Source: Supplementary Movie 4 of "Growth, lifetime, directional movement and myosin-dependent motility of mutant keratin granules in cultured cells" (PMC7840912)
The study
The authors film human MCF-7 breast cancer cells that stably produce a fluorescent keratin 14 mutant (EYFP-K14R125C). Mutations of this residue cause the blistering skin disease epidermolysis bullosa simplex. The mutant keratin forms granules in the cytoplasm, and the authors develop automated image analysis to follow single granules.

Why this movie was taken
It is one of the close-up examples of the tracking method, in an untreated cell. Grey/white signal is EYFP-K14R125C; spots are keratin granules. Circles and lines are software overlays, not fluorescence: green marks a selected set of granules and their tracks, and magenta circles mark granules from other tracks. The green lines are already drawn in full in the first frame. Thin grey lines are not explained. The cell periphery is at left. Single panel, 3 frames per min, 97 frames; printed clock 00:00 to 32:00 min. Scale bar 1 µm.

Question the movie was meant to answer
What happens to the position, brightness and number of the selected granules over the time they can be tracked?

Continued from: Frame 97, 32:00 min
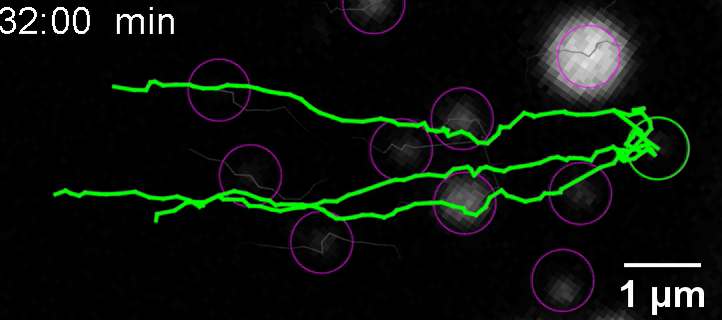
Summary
In this MCF-7 cell, EYFP-K14R125C granules move through assembly, inward transport, coalescence and loss. Faint granules keep becoming detectable, mostly toward the periphery, probably through new assembly. The three selected granules enter detection at 00:00, 05:00 and 10:20. They travel inward at roughly 0.2–0.6 µm/min, with pauses, and gain keratin almost continuously, mostly without visible contact, so they probably add soluble subunits; small faint neighbours may add a little. Actin is not imaged here, but disrupting it nearly halts particle movement in keratinocytes with K14 R125P [PMC7177522], and in the companion movies a myosin II inhibitor slows granules by about a quarter.

The first and second granules touch at 22:40 and form one round granule by 23:40, which then loses about a fifth of its signal by 25:00. The third touches it at 25:20, is tracked with it as one by 26:20, and rounds up by 27:20. The pooled granule stops steady inward travel and loses signal from about 26:20, leaving only a trace at 32:00. Nearby granules stay bright or brighten, which favours disassembly over bleaching or a general focus shift. Where the keratin goes cannot be seen.

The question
The selected granules move inward by several micrometres, up to about 8 µm, then wander where their tracks converge. They brighten from near background (compare 00:00, 11:00 and 19:00), first mostly by gradual gain and then through fusion, where total signal is roughly conserved, before fading almost completely (26:20–32:00). Their number rises from one to three as they become detectable (00:00, 05:00, 10:20), then falls to two (23:00) and one (26:20).

The movie answers clearly for position and tracked number, and for the overall rise and fall in brightness. It answers only partly for mechanism. The companion whole-cell recording is a projection of several focal planes covering most of the granule signal; if this close-up was made the same way, loss by defocus is less likely. Without depth information here, drift in depth or detection before birth still cannot be fully excluded, and this is one small region.

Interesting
1. Granules a little under or about 1 µm apart jump together within 20 s, then round up in one to two minutes (22:20–23:40, 25:00–27:20, 29:00–30:40). This suggests cohesive, rearrangeable keratin, perhaps liquid- or gel-like. Fusion is fairly certain, its cause is not. Fast volumetric imaging, FRAP and photoconversion of one partner would test mixing.

2. Three apparent fusion products fade while neighbours persist (about 06:40–13:00, 15:20–22:40, 26:20–32:00), each starting within minutes of fusing. Loss may be triggered locally or by granule age or position, for example through keratin phosphorylation; p38 MAPK is known to control the formation and disappearance of keratin aggregates [PMC7177522]. Confidence is moderate, as small granules fade too and one large granule fused at 29:40 is still gaining signal at 32:00. Z-stacks, kinase inhibitors and photoconversion could test this and follow the released keratin.

3. Selected granules gain keratin while transport slows or stalls (the first at 04:20–06:20, the second and third at 13:40–17:20), so growth and transport may be separable. Confidence is moderate. Labelling actin and acutely inhibiting it while measuring single-granule signal would test this.

